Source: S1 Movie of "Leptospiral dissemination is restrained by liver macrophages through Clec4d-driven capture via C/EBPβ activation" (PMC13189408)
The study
The authors inject pathogenic Leptospira interrogans into mice and ask where the bacteria go during the first hour of infection, which organs and cells interact with them, and through what molecules.

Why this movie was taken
It is the intravital microscopy view of the liver in a living mouse with no cell-depleting treatment; the paper uses C57BL/6 mice. The mouse received 1 × 10^8 FITC-labelled leptospires intravenously. Green (label "Lep") is the leptospires; red (label "KC") is Kupffer cells, the liver's resident macrophages, stained with AF647 anti-F4/80; cyan (label "Vasculature") is the lining of the liver sinusoids, stained with AF594 anti-CD31. Single panel. The text speaks of the first 10 minutes after inoculation, the figure legend of imaging at 10 min; the frame interval is not stated. A clock is printed on the first frame (00:00:00:000) but not on the last. Scale bar 10 µm, printed on the first frame.

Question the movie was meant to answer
How do leptospires behave in the liver sinusoids soon after entering the blood, and where are they relative to the Kupffer cells and vessel walls over time?

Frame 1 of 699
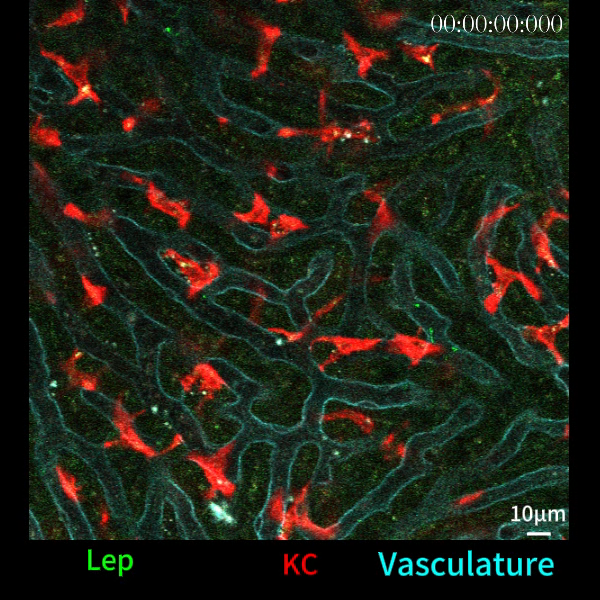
The liver sinusoids are the blood filter being tested here. Blood percolates slowly between plates of hepatocytes, which are unlabelled and fill the dark areas between vessels. CD31 outlines the endothelium of a branching network of channels roughly 10 µm wide. F4/80-positive Kupffer cells sit in and along these channels, with bodies and arms that span or line the lumen, so passing particles are likely to touch them. In other bloodstream infections, Kupffer cells catch many bacteria within minutes using complement and scavenger receptors. The experiment asks whether leptospires, thin motile spirochaetes, are caught in the same way, stick to the endothelium, or flow past.

At this moment few leptospires are detectable despite the large intravenous dose. A small group of FITC-bright dots and short streaks lies in a sinusoid beside a Kupffer cell right of centre, and isolated specks lie elsewhere, one close to a vessel wall. The Kupffer cells are well spread and are not visibly loaded with bacteria. The pale or yellowish granules in and near some of them give signal in several channels, so they are probably autofluorescent material rather than captured leptospires. One frame cannot tell attached bacteria from passing ones, and clock zero need not be the moment of injection.

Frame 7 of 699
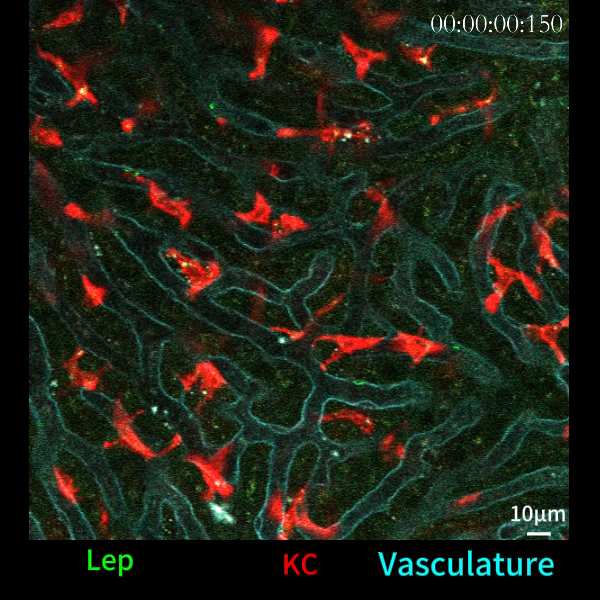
Most of the detectable leptospires are being carried through the sinusoids by blood. In 0.6 s (the clock's last field counts 25ths of a second), most of the group beside the Kupffer cell right of centre has gone and bacteria appear in other channels. In the upper-left sinusoid a FITC-bright dot near the wall gives way to a pair of dots roughly 10 µm further along, at the arm of a Kupffer cell. In the sinusoid below the central Kupffer cells, a curved leptospire slides about 10 µm along the wall. New images come about every third of a second, so both steps mean roughly 30 µm/s if the clock runs in real time. Leptospires swim at about 20 µm/s (PMC7434897), so these speeds alone do not separate slow plasma near the wall from swimming; the rapid turnover in several channels favours flow.

One short streak just beyond the end of the right-of-centre Kupffer cell keeps its place, so it may be held by that macrophage or the adjacent endothelium. This interval is too brief to show stable capture, and the Kupffer cells show no visible uptake.

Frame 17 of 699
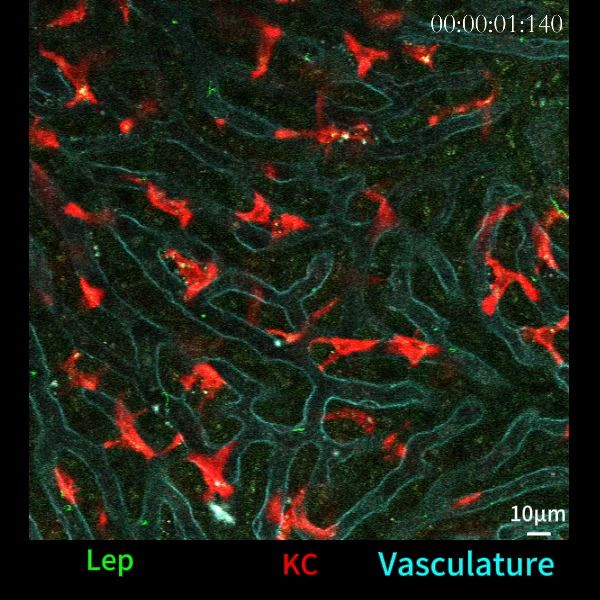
Leptospires are now showing two behaviours: most stream through the sinusoids, while a few stop at Kupffer cells. The curved leptospire below the central Kupffer cells has gone, and many new bacteria appear in other channels. In the curved channel at upper left, bacteria come through one after another: a compact one pauses at the bend and leaves, and a new group enters from upstream, moves about 7 µm in one image step and is now the irregular signal near the wall. That signal is therefore traffic, not one attached cell.

By contrast, one of the pair that reached the upper-left Kupffer-cell arm has lodged where the arm meets the body and has stayed for most of the past second, which fits very early arrest by the macrophage. The streak just beyond the right-of-centre Kupffer cell also stays put but changes from a short bar to a bent form, as expected of a live spirochaete held at one point and flexing, although flow could also bend it.

At the right edge, a bright thread roughly 8–10 µm long, plausibly one leptospire lying flat, has just arrived with one end on a Kupffer cell. This is contact, not demonstrated uptake, and the macrophages keep their shape.

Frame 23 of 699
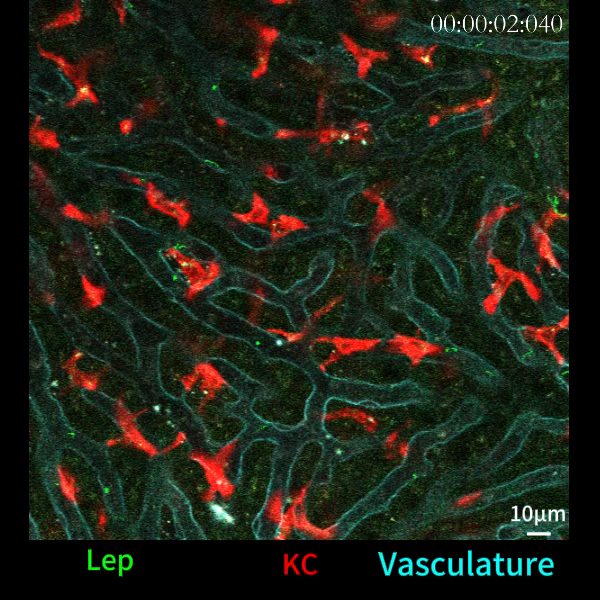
Leptospires travel through the sinusoids at different rates, with some pausing or stopping at Kupffer cells. In the wide channel left of centre, a compact bacterium, if it is the same one throughout, advances about 25 µm along the vessel in two nearly equal steps, or roughly 35–40 µm/s, while the bent thread farther down and others vanish between images. Steady transport along the channel, faster than the usual swimming speed, fits carriage in slow plasma near the wall.

Upstream of that, a squiggly leptospire or small cluster reaches the tip of the granule-bearing Kupffer cell and shifts several µm along it, and a second bacterium appears at its flank. This suggests loose contact, not firm capture. In the curved channel at upper left the irregular bacterium has moved on downstream, and a fresh compact one arrives at the bend, so that wall is still only a thoroughfare.

By contrast, bacteria remain beside the right-of-centre Kupffer cell and at the upper-left Kupffer-cell arm. Signal at the right-edge macrophage is now more clumped, consistent with tethering or new arrivals. No uptake is evident.

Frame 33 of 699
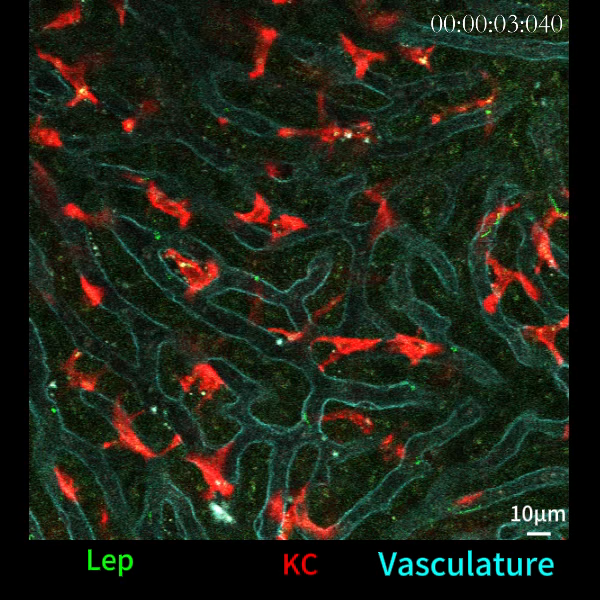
Kupffer cells are still losing most of the leptospires they touch to the blood, and holding a few. At the granule-bearing macrophage, the squiggly bacterium leaves the tip. A bright one then appears at the cell's downstream flank and, if it is the same one throughout, moves on into the next sinusoid in steps of roughly 7–9 µm, about 25 µm/s, ending near the wall. New leptospires advance toward the same macrophage from upstream, in the same direction as those leaving, which favours carriage by flow. This supports brief, weak contact here, too loose or too short for receptors to secure the bacterium.

The compact bacterium at the upper-left bend has moved on along its channel, so that wall does not retain it. By contrast, signal persists at the upper-left Kupffer-cell arm, now for more than 2 s, just beyond the right-of-centre Kupffer cell, and at the right-edge one, where it looks thread-like again. These are the best candidates for tethering, although replacement by new arrivals is possible. A fresh thread now lies across the curved Kupffer cell nearby, but one appearance cannot show capture.

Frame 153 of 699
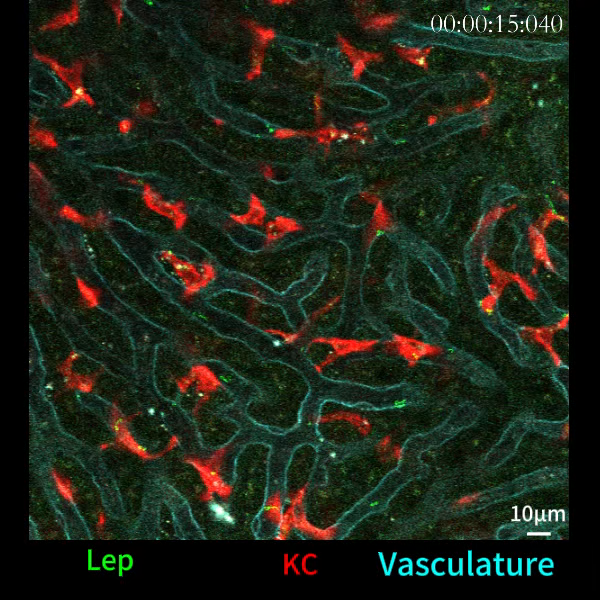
Kupffer cells have caught leptospires one after another over the past 12 s, and about ten sites in the field now hold FITC signal, although many bacteria still pass by. On the crescent-shaped cell at lower left, a compact signal arrived at about 5 s and has held for 10 s. Others lodged at the lower end of the triangular macrophage (about 5 s), just off the end of the elongated upper macrophage (6 s), and at the upstream tip of the granule-bearing cell (8 s). On the bottom macrophage cluster, a thread that drifted in with others just upstream settled across the cell at about 12 s and has not moved since. The tip of a macrophage in the right-hand group has gained two bright spots at about 12 and 15 s. Such abrupt arrivals followed by stillness fit tethering by surface receptors, not autofluorescent granules; overlap with F4/80 does not prove uptake.

Other contacts remain uncommitted. A squiggly leptospire has just reached the crescent cell's upper body, and the thread across the curved macrophage has gone. A thin thread has also lain for about 10 s in the wide sinusoid left of centre, away from any Kupffer-cell body, perhaps tethered to endothelium.

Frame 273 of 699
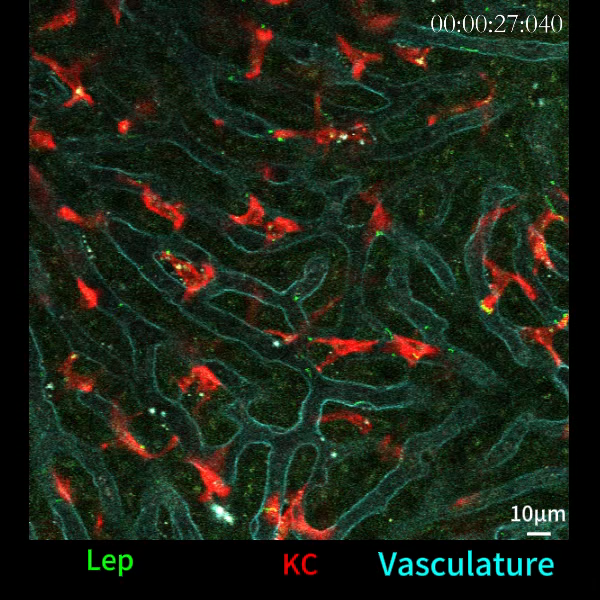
Kupffer cells are keeping the leptospires they have secured and adding more, while the blood clears most others from view. The thread across the bottom macrophage cluster has held for about 15 s and the compact signal on the crescent-shaped cell for about 22 s, which strengthens the case for firm tethering. At the lower tip of a macrophage in the right-hand group, a band roughly 7–8 µm long appeared within one image step at about 16 s beside two earlier spots and has stayed, so several bacteria have probably accumulated there. A right-edge macrophage gained signal at about 20 s, and the elongated upper macrophage a second bacterium, on its flank, at about 24 s.

Most other contacts are brief. The squiggly leptospire on the crescent cell's upper body has gone, and a cluster at the granule-bearing macrophage passes within about 1 s. The thread in the wide sinusoid stayed near one place for about 20 s before disappearing near 26 s, so any endothelial hold there was reversible. Another thread has lain along a lower central sinusoid wall since about 17 s.

Known macrophage receptors could secure the held bacteria, but the cells keep their shape and engulfment is not shown.

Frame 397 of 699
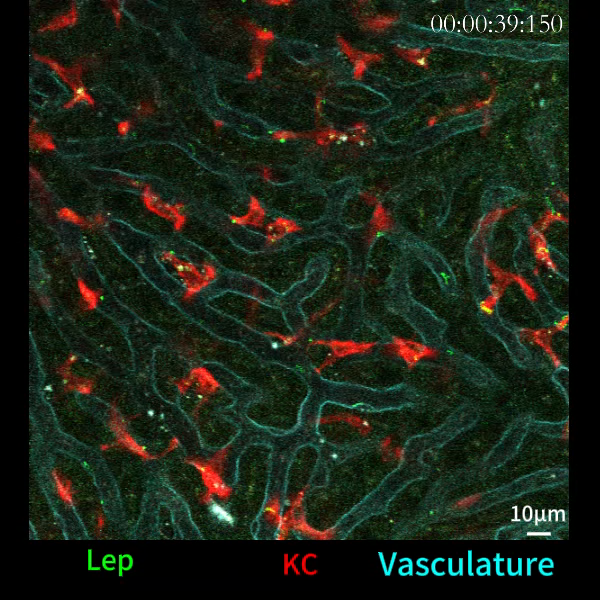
Leptospires are still building up on the Kupffer cells because new ones are caught while earlier captures hold. At about 36 s, FITC signal newly settles on both of the paired macrophages near the centre of the tissue, one bacterium at a side tip and another on the neighbouring body, and on the base of an arm of the macrophage beside the crescent cell; all three have stayed for at least the last 3 s. Signal on the bottom cluster has now lasted about 27 s and on the crescent cell about 35 s, and the bright load at the right-hand macrophage tip also remains. The granule-bearing macrophage has held signal at its upstream tip since about 8 s, while other bacteria touch its downstream flank and leave within a second or two, so one cell can both retain and lose leptospires.

The thread along the lower central sinusoid wall has stayed about 22 s, so some attachment away from Kupffer-cell bodies lasts as well, although an out-of-focus Kupffer-cell arm could be holding it. The macrophages barely change shape, and uptake remains unproven.

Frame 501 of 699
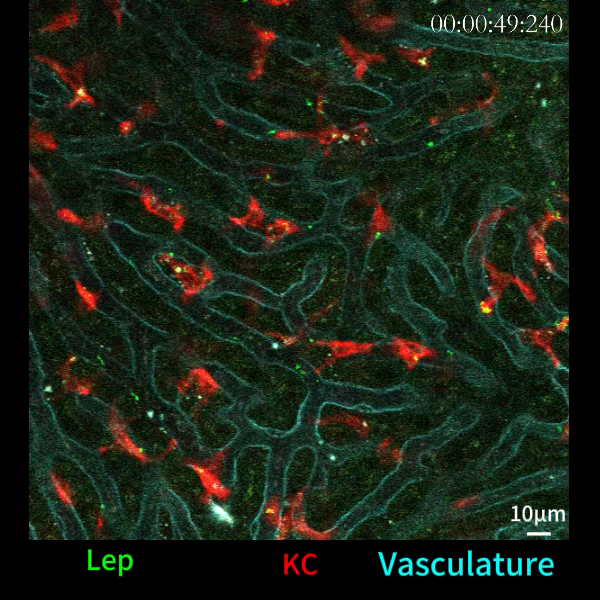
Kupffer cells hold their established leptospires, but several weaker holds give way. FITC signal has now lasted about 45 s on the crescent cell and 38 s on the bottom cluster; it also persists at the granule-bearing cell's upstream tip and the right-hand macrophage tip. At about 43 s the bacterium on the side tip of the paired macrophage lets go after 7 s, is next seen on the neighbouring macrophage about 17 µm away, stays there for some 2–3 s and is lost. The thread on the lower central sinusoid wall is released in the same instant, after 26 s, and the second bacterium on the elongated macrophage's flank had left its place at about 40 s. A change in local flow could have pulled weak tethers loose, but coincidence is possible.

In the sinusoid at left, a leptospire about 10 µm from the nearest macrophage creeps along at about 2–3 µm/s, changing from straight to hooked. It is probably alive and crawling or being dragged along the endothelium; leptospires crawl on cultured kidney cells (PMC7419657). Another, if it is the same one throughout, sweeps past in the same general direction at about 45 µm/s, so blood probably carries it. Uptake remains unproven.

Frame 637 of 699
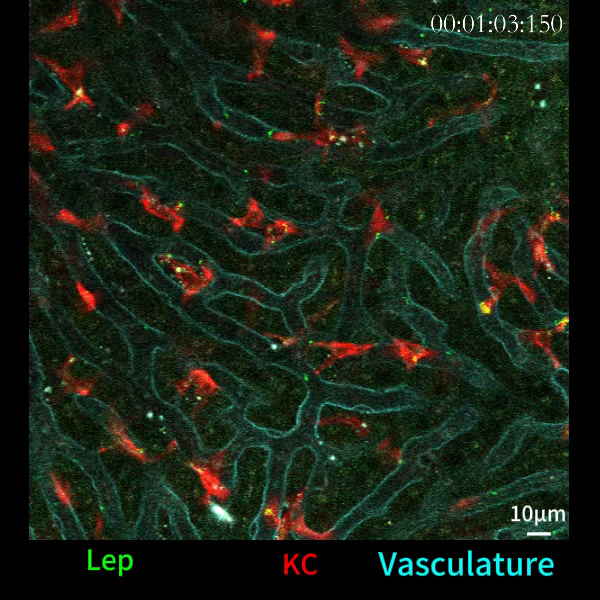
Kupffer cells remain the most durable holding sites as leptospires keep passing through the sinusoids. FITC signal has now lasted about 51 s on the bottom cluster and 59 s on the crescent cell, and it persists at the right-hand macrophage tip, at the granule-bearing cell's upstream tip and, since about 6 s, just off one end of the elongated upper macrophage. New signal has settled at about 58 s on the side of the triangular macrophage and beside the downstream flank of the granule-bearing one, so capture continues, by surface receptors most probably.

Contact still often fails to become capture. A thread roughly 10 µm long lies along the granule-bearing cell's upper edge and is mostly gone within a second. Signal brightens on the macrophage just upstream, but too recently to call it held.

The hooked leptospire in the left sinusoid kept creeping downstream, about 30 µm in 17 s with pauses, until it was lost at about 61 s, so it moved along the vessel without being fixed. A fainter signal has stayed at a sinusoid wall bend right of centre since about 52 s, with no Kupffer-cell body visible there. The Kupffer cells keep their overall shape, and internalisation remains unproven.

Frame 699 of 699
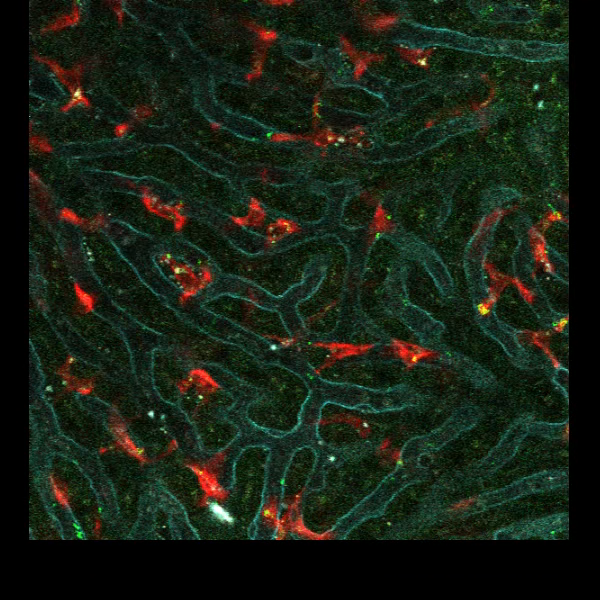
Blood is carrying new leptospires past Kupffer cells that still hold their earlier catch. In the lower-left sinusoid, a large bright FITC body, probably several clumped leptospires, passes a Kupffer cell in under a second at roughly 90, then 65 µm/s. That favours carriage by flow over swimming; its jagged outline may be scan distortion of a moving object. Why this macrophage did not hold it is unclear, but speed or distance may have limited receptor binding.

FITC signal has persisted for about 57 s on the bottom cluster and 65 s on the crescent cell, and it remains at the right-hand macrophage tip, the granule-bearing cell's upstream tip and the end of the elongated upper macrophage. The newer signals on the triangular macrophage and at the granule-bearing cell's flank have also stayed. The brightening just upstream of the granule-bearing cell has faded, so that contact was brief.

One compact bacterium in the lower-left sinusoid has now kept its place for about 31 s, within about 5 µm of an F4/80-positive process, so either endothelium or Kupffer cell could be holding it. Over about 70 s, the movie supports selective, durable capture amid continuing passage, without showing internalisation.

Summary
Liver sinusoids slow the blood and bring its particles against Kupffer cells, whose bodies and arms lie in the flow. Over about 70 s, blood carried leptospires through continuously, at roughly 25–45 µm/s for single bacteria and up to about 90 µm/s for one clump. The faster ones outran leptospiral swimming, about 20 µm/s (PMC7434897), so flow probably moved them.

Kupffer cells stopped a minority, starting within the first 2 s at the upper-left arm and the right-edge cell. By 15 s about ten Kupffer-cell sites held FITC signal, each gained in an abrupt step, and nearly all kept it to the end: the crescent cell from 5 s, the end of the elongated macrophage from 6 s, the bottom cluster from 12 s and the right-hand tip from 12–16 s. Bright FITC spots on or within about 2 µm of F4/80-positive cells rose from about one to about twelve per image by 40 s, while those elsewhere stayed near five. Surface receptors probably hold them; scavenger receptor A1 is a known uptake receptor for leptospires on mouse macrophages (PMC8153709), but the movie does not identify the receptor. Some holds were reversible, after 7 s at the paired macrophage and about 16 s on the elongated one. The cells kept their overall shape.

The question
The movie answers much of it. Leptospires move through the sinusoid lumen and along its walls and repeatedly contact Kupffer cells, and a minority become stably attached there. Frames 1–33 show passage, brief contact and the first arrests; frames 153, 273, 501 and 699 show accumulation and persistence on macrophages. Some bacteria also stay or creep along walls away from visible macrophage bodies (frames 153–637), but endothelial binding is uncertain because Kupffer-cell arms may lie out of focus.

The movie does not establish internalisation, the fraction captured or the receptors used. It samples about 70 s in one plane, with about three new images per clock second. Its clock runs like a playback timecode, so speeds and durations assume real-time playback and give no time since injection.

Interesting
1. Kupffer-cell holds outlast most wall holds. About ten early macrophage sites kept signal for 50 s or more, while threads on the wide and lower central sinusoid walls left after about 20 and 26 s. The wall thread and the paired-macrophage bacterium let go together at about 43 s, perhaps through a change in flow. A spot beside an F4/80-positive process (31 s) and a streak just beyond the right-of-centre cell (most of the movie) are exceptions. Confidence is moderate for the difference, low for the cause. Test: map sites in 3D with flow tracers, then block CRIg or scavenger receptors.

2. Captured signal becomes more compact. On the bottom cluster a thread about 4.5 µm long and 2 µm wide at 20–25 s becomes a spot about 3.5 by 2.5 µm by 50–60 s, and at the right-hand tip a 7–8 µm band shrinks to 5–6 µm and thickens. The leptospires may be coiling or being drawn into the macrophage, though tilt, focus or replacement could explain this. Confidence is moderate for the change, low for entry. Test: fast z-stacks, a pH-sensitive label and antibody staining of bacteria still outside.

3. In the left sinusoid, a leptospire creeps about 30 µm in 17 s (frames 443–611), near 2 µm/s and flexing, while another sweeps past at about 45 µm/s. It may be crawling on the endothelium, as leptospires do on cultured kidney cells (PMC7419657), or dragged by flow on weak tethers. Confidence is high for the slow movement, low for crawling. Test: compare live, killed and non-motile leptospires after Kupffer-cell depletion.

